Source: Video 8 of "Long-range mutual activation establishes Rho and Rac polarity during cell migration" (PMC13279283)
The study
The authors use light to switch on Rho or Rac in a small region of initially unpolarized HL-60 cells (human, neutrophil-like) and follow signalling in the rest of the cell.

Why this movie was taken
To follow the membrane lipid PIP2 while Rho is activated locally with opto-LARG, a light-recruited Rho activator. Two clips play one after the other, each of one cell. Clip 1: Tubby-R332H-HaloTag, a low-affinity probe thought to recognize mainly newly generated or exposed PIP2. Clip 2: Native-Tubby-miRFP650, a high-affinity probe for total PIP2. Both are confocal, shown in green on a pale background; darker green appears to mean more probe. A dashed blue circle, seen in the last frame, presumably marks the illuminated region. Methods give 90 s of local illumination for such experiments. Clocks are printed: clip 1 opens at 0 s and clip 2 ends at 186 s; these are separate recordings. Frame interval not stated. Scale bar 10 µm; the bar differs in length between clips.

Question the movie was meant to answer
Does either probe's signal change in level or distribution during local Rho activation, where and when, and do the two probes differ?

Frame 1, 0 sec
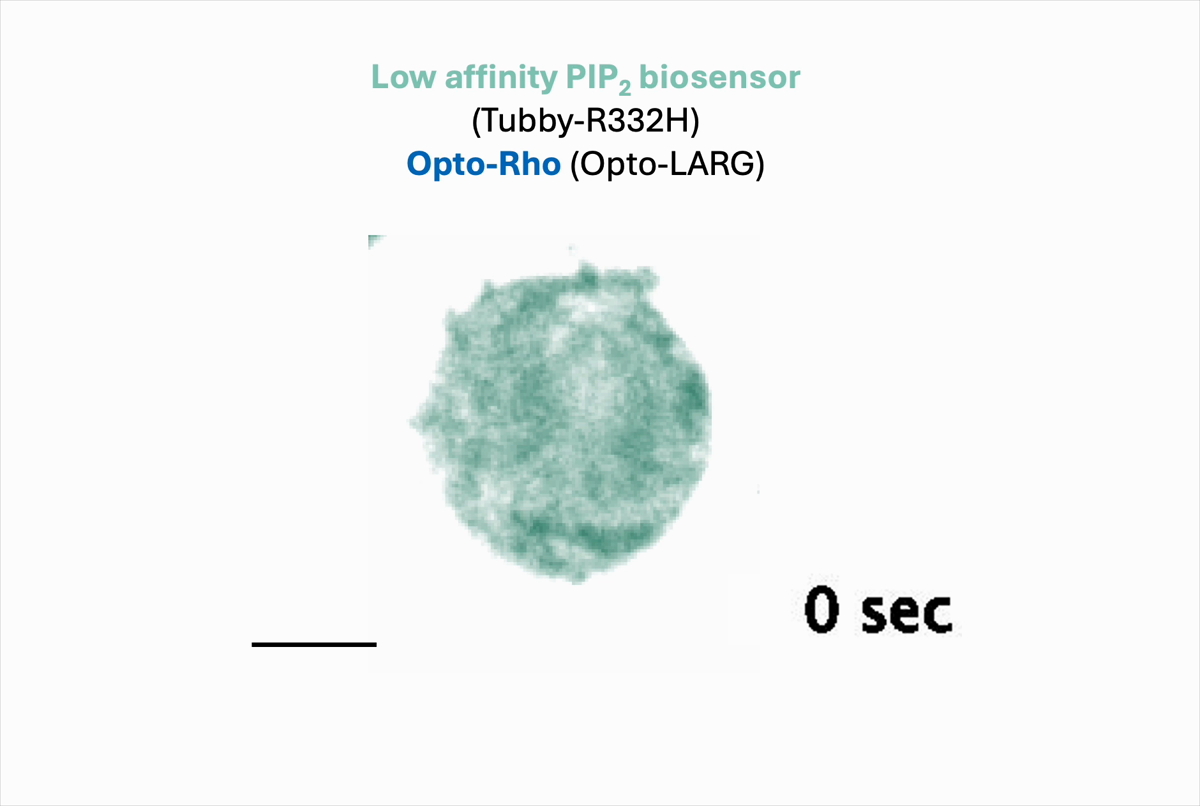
The cell is an HL-60, a neutrophil-like cell that migrates by separating a Rac-driven protruding front from a RhoA-driven contractile rear. PIP2, a lipid of the inner leaflet of the plasma membrane, helps link the two: it anchors ERM proteins that tether membrane to cortical actin, and it is the substrate for PI3K and PLC. Light will recruit LARG, a Rho activator, to one patch of membrane. Known downstream steps are ROCK, myosin II contraction and, in other cells, PIP5K stimulation, so PIP2 could be made, exposed or redistributed, either at the patch or far from it. Tubby-R332H binds PIP2 weakly, and in some cells the mutation abolishes membrane localization altogether [PMC2755470], so much of it should stay cytosolic until accessible PIP2 rises.

The cell now looks unpolarized: it is roughly round, with only small, scattered protrusions and no dominant front or tail. By the printed bar it is about 24 µm across, unusually wide for an HL-60 cell, so either it is strongly flattened or the bar overstates its size. The probe fills the cell body without forming a continuous bright rim, as expected for weak binding. It is not uniform, though: two patches near the edge are already enriched, perhaps from local PIP2, folded membrane or thicker cytoplasm. Paler areas probably mark organelles that exclude it. No illuminated region is marked, so this serves as the provisional baseline.

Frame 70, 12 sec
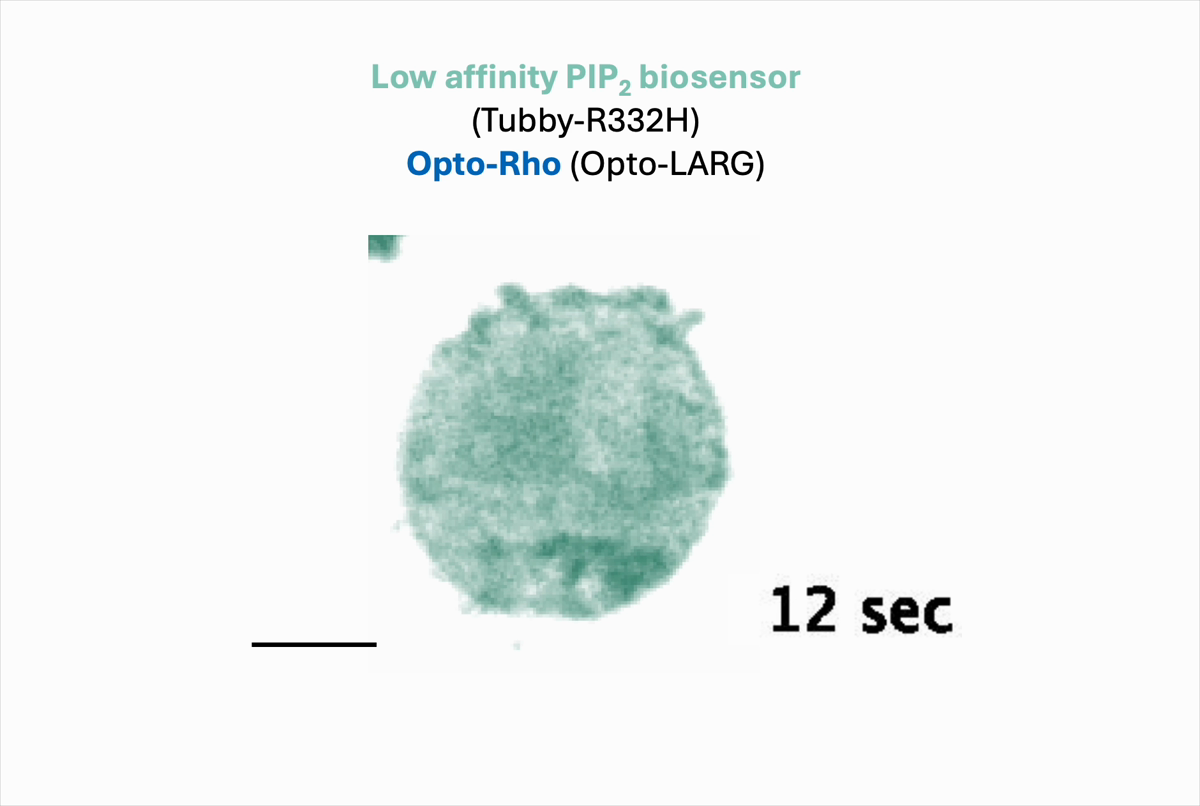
The cell is still spreading and probing its surroundings in all directions, with no sign yet of a Rho-driven contractile rear. Its outline widens from about 24 to 26-27 µm while staying round, which probably reflects actin-driven spreading on the substrate, although a small focus shift could contribute. Rho-ROCK-myosin contraction would instead be expected to pull in one side, and none retracts. Opposite the broad probe-rich patch, the small edge protrusions turn over within seconds: a knob becomes a thin finger, and by 12 s short ruffles line that margin.

Tubby-R332H still forms no continuous rim, so there is no clear cell-wide rise in accessible PIP2. The smaller patch on the flank lasts to about 10 s and has largely dispersed by 12 s, whereas the broad patch persists. Such a transient patch fits a short-lived membrane fold or thicker cytoplasm at least as well as local PIP2 synthesis. Whether the light is on yet cannot be told.

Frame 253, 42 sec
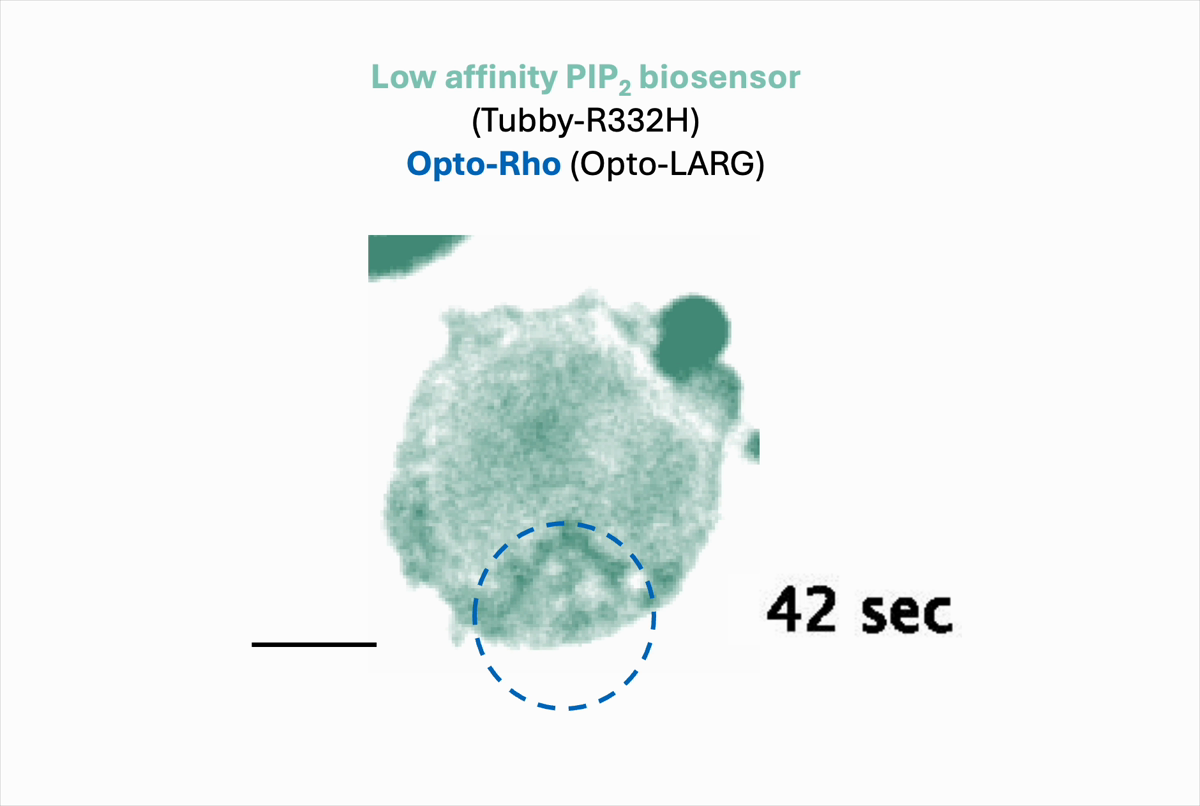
Rho activation has begun, and the cell answers first far from the target: it blebs on the flank obliquely opposite, while no contractile rear has yet formed at the lit margin. The target region appears at 12-14 s, so the earlier frames are the pre-light baseline. A small probe-rich knob stands on that flank at 24 s. By 26 s it has become a smooth, intensely labelled bleb about 4 µm across, and by 30 s it is about 5 µm long with a second body beside it. Swelling this fast, from the cell's own edge, fits pressure pushing membrane off weakly attached cortex. By 40 s the first bleb has shrunk and dimmed, probably as cortex is rebuilt beneath it, but at 42 s a new bleb about 6 µm across bursts out beside it. The pale band at its base may be the old cortex left behind.

Tubby-R332H reaches the display limit in the swollen blebs, so a rim could not be seen there. In the fading bleb at 40 s it does mark a rim around a paler lumen, which fits PIP2-bound probe on the bleb membrane. Thick cytoplasm probably adds to the signal.

The lit margin has moved outward by about 2 µm rather than retracting. The probe-rich patch there predates the light and only becomes a mesh around pale, probably vesicular holes, so Rho has not raised accessible PIP2 at the target. A modest enrichment on one unlit flank persists from 32 s.

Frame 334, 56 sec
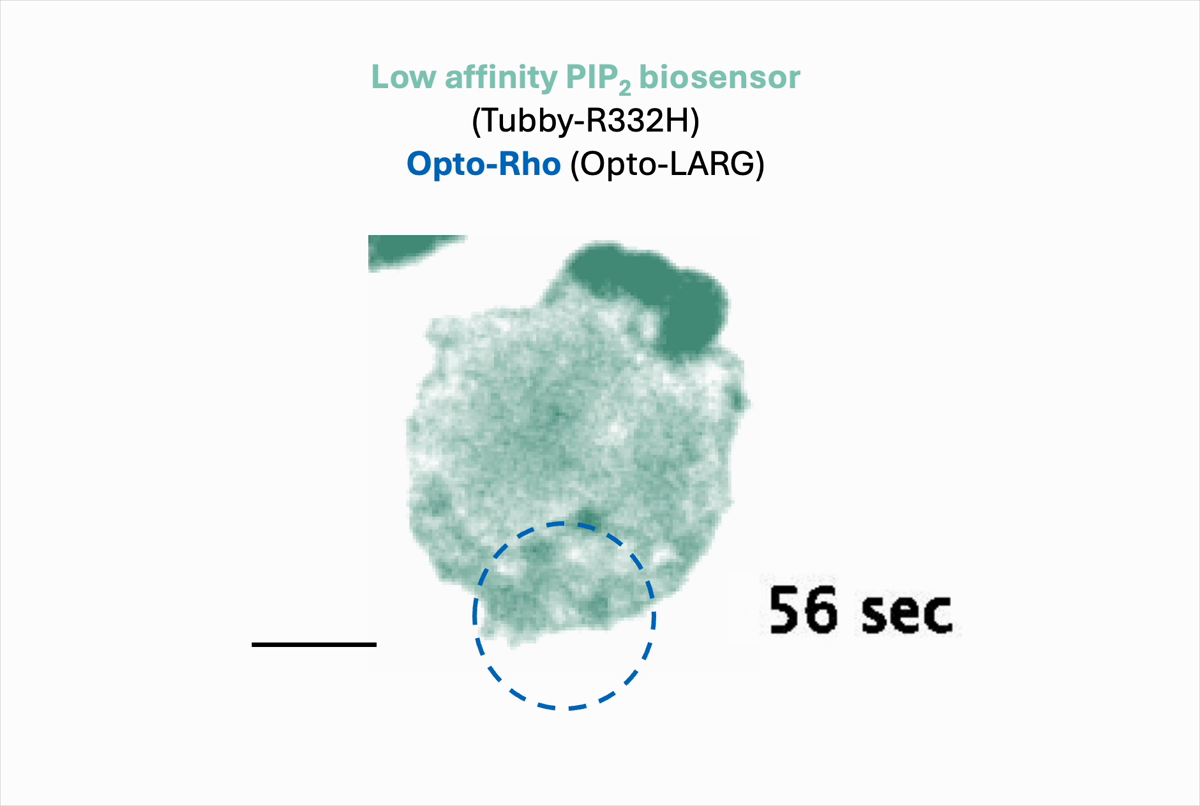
After about 40 s of Rho activation the cell is blebbing strongly opposite the light, and its lit edge gives a first hint of contraction. The round bleb of 42 s spreads along the far margin within 2 s into a lobed cap, about 10 by 9 µm at 44 s and 12 µm long by 46 s. Such sideways spreading is typical of a bleb whose membrane peels progressively off the cortex. The pale band beneath it breaks up by 56 s, leaving dim cytoplasm continuous with the cap, so the cap belongs to this cell.

The lit margin straightens and draws in about 1 µm, while the unlit flank beside it pulls in nearly 2 µm, mostly after 50 s. The flank on the other side edges out slightly. Myosin-driven cortical contraction would fit and could supply the pressure that inflates the blebs, but whole-cell drift or loss of adhesion could move the edge too.

Tubby-R332H stays at the display limit throughout the cap, so more accessible PIP2 and thick, organelle-free cytoplasm cannot be separated there. It does not accumulate in the lit region, whose mesh persists but looks somewhat paler, and the flank enrichment shrinks to a spot. Local Rho activity is therefore not visibly making more accessible PIP2 at its own site.

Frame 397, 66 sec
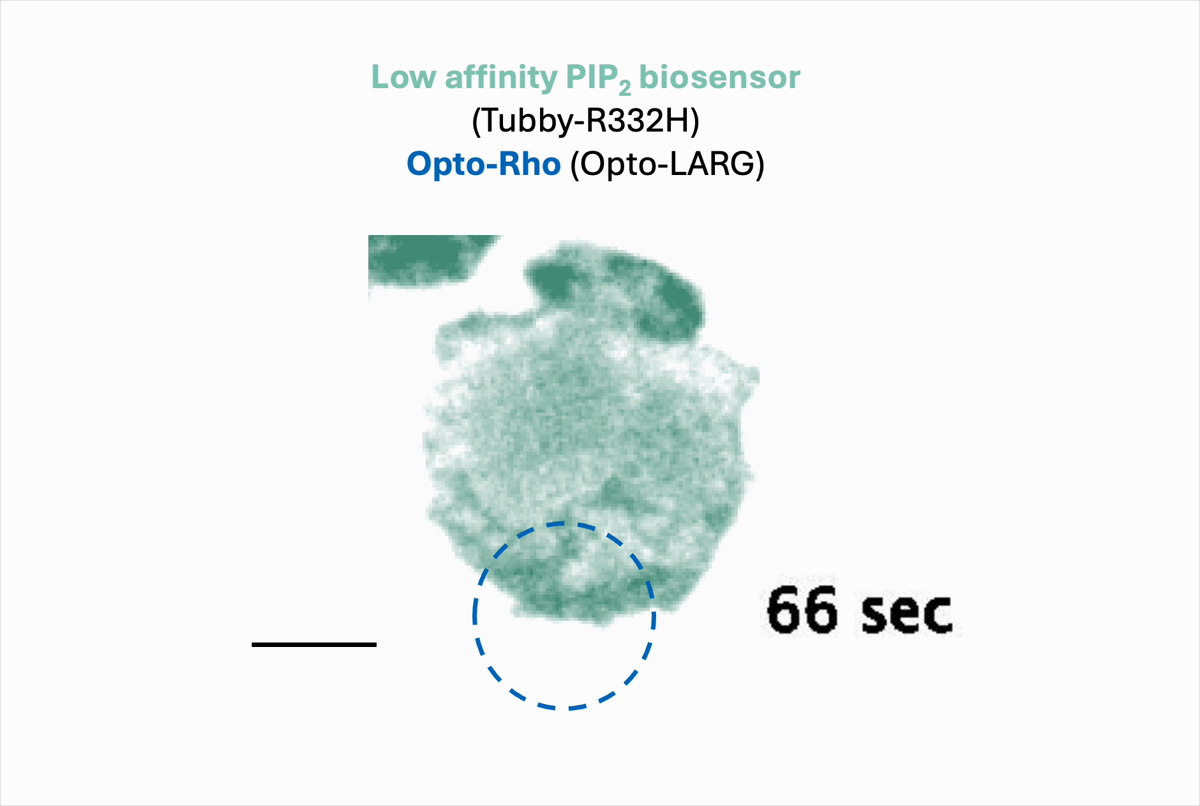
Local Rho activity, now about 50 s old, is probably pulling in the lit edge while the bleb cap opposite starts to recover. The part of the lit margin that still jutted out at 60 s retracts by about 2.5 µm by 66 s, mostly between 60 and 62 s, and the middle of the margin by about 1 µm. The flank beside it also draws in, by about 1.5 µm, so some drift may contribute, but the lit retraction fits ROCK-myosin contraction better than before.

As the edge withdraws, Tubby-R332H concentrates into a band along it from 62 s, rising from about 0.9-1.0 to 1.3 times the level at the cell centre and spilling onto the neighbouring unlit margin. Newly accessible PIP2 could explain this, but since the band follows retraction, crowded cytoplasm and folded membrane are at least as likely.

Across the cell, the cap falls below the display limit from 62 s and dims into two foci joined by weaker, mottled signal, while a cleft deepens at its base. This is what a bleb would do as new cortex forms under its membrane and its contents mix with the body. Falling accessible PIP2 could add to the loss. The nearby cell also turns mottled, so a focus change may exaggerate it.

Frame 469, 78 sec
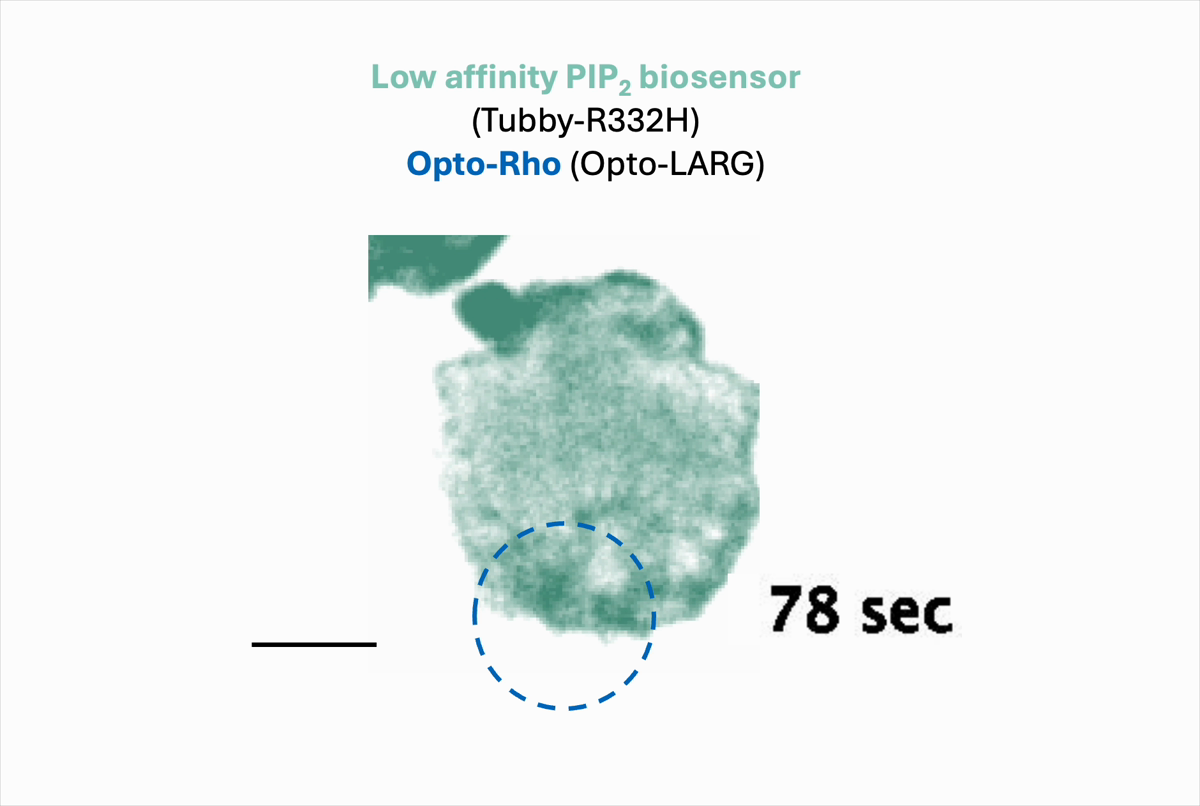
About 60 s into Rho activation, the cell blebs again opposite the light, as a smooth bulge swells from a corner of the fading cap. The bulge appears within 2 s, at 74 s, and grows to about 5-6 µm by 78 s. The rest of the cap dims, its cytoplasm becomes continuous with the cell body and the cleft shallows. One bleb thus recovers while the next inflates beside it, as expected when pressure stays high and membrane is held most weakly at the margin of the old bleb.

Tubby-R332H fills the bulge to the display limit, far more strongly than nearby cytoplasm. Newly accessible PIP2 could contribute, but solid filling also fits thick, organelle-free cytoplasm, and saturation would hide a rim.

The lit margin stops retracting and edges back out by nearly 1 µm, and the flank on one side pulls in; the other flank has reached the border of the field, so its movement cannot be judged. The probe band along the lit edge breaks into patches around pale holes but stays about 1.3-1.4 times the level at the cell centre. The enrichment there therefore persists after retraction has stopped, although folded or crowded membrane would also persist.

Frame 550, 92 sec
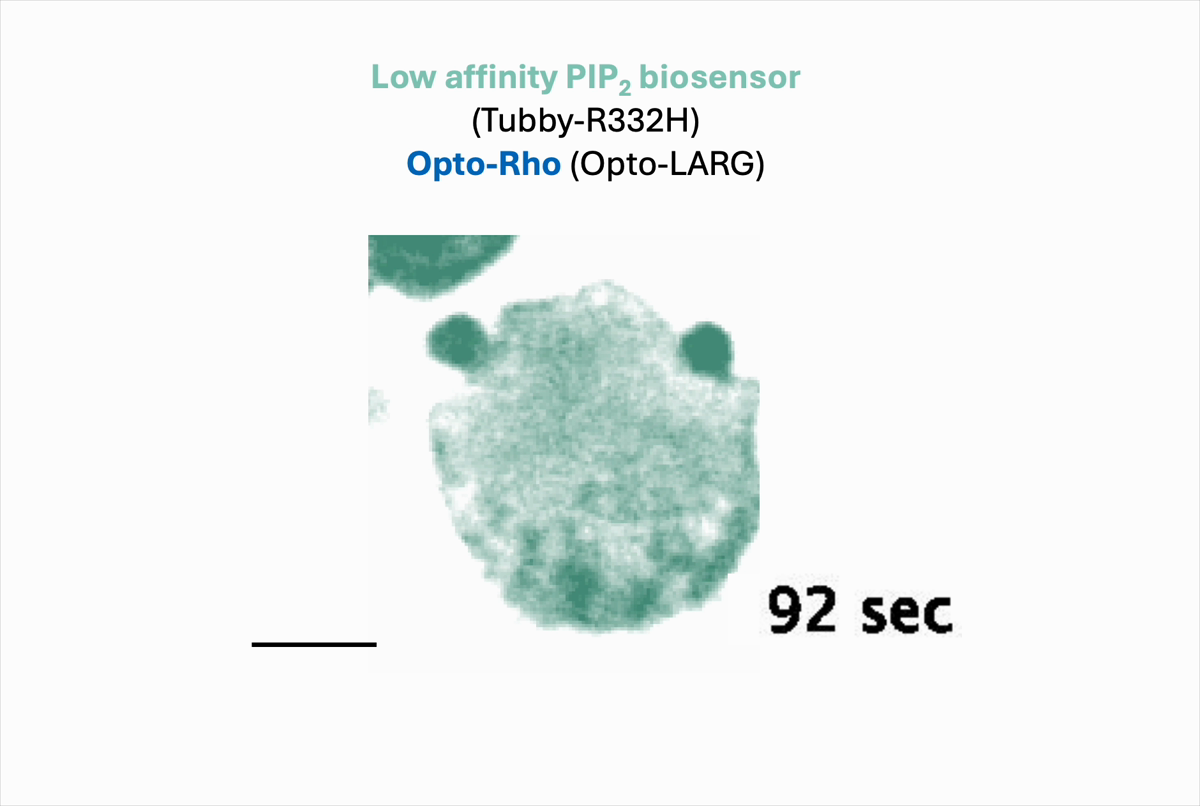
The end of the cell opposite the light keeps blebbing, now at two sites. The first bulge rounds up on a narrower base and shrinks to about 4-5 µm. A second starts as a small, intensely labelled spot at the far corner of the cap at 86 s and is already 3-4 µm across at 88 s. Such fast, smooth swelling fits pressure pushing membrane off a weakly attached cortex, and Rho-driven contraction could supply that pressure.

Between them the rest of the cap dims to the level of the cell body, so its earlier enrichment was transient. Tubby-R332H still fills the bulges solidly, at the display limit, which by itself does not show new PIP2.

The lit margin holds its position and rounds. Probe patches along it stay about 1.3-1.4 times the level at the cell centre, and the unlit flank beside it has climbed to the same level since about 76 s. The enrichment thus spreads over one side of the cell rather than marking the target alone, so it does not report a PIP2 rise confined to the Rho site. The target mark is gone by 92 s, suggesting the light has ended after about 78 s.

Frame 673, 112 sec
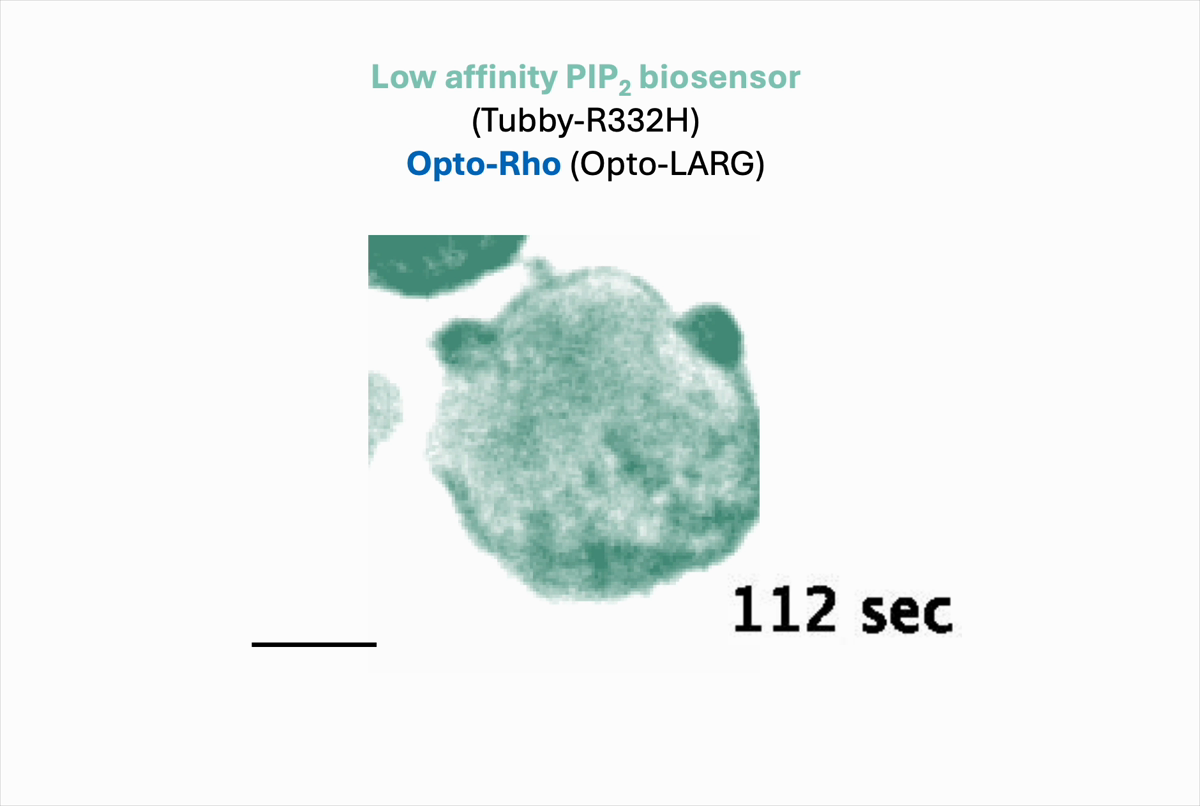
The cell now contracts from the formerly lit side while its opposite end advances, a first sign of front-rear polarity. The lit margin withdraws about 2.3 µm, steadily after 98 s, while the far margin moves out about 2 µm and rounds into a smooth dome, with a stubby projection growing toward the nearby cell from 104 s. The two ends move together by a similar distance, so the cell is shifting away from the former Rho site; the nearby cell barely moves, so stage drift is unlikely. Continued ROCK-myosin contraction fits, since Rho and myosin activity may outlast the light, though the cell could also be crawling.

One bleb shrinks and dims, probably as cortex reforms beneath it. The other broadens and by 112 s merges with the flank.

From 110 s Tubby-R332H thinly outlines much of the edge, including the dome and both flanks. The outline is strongest at 112 s, but the cell centre and nearby cell brighten in that frame as well, so part of this is imaging. More accessible PIP2 could outline the edge, but so would a steeper cell margin. The probe-rich band along the retracting margin flattens and weakens, from about 1.4 to 1.1 times the level at the cell centre.

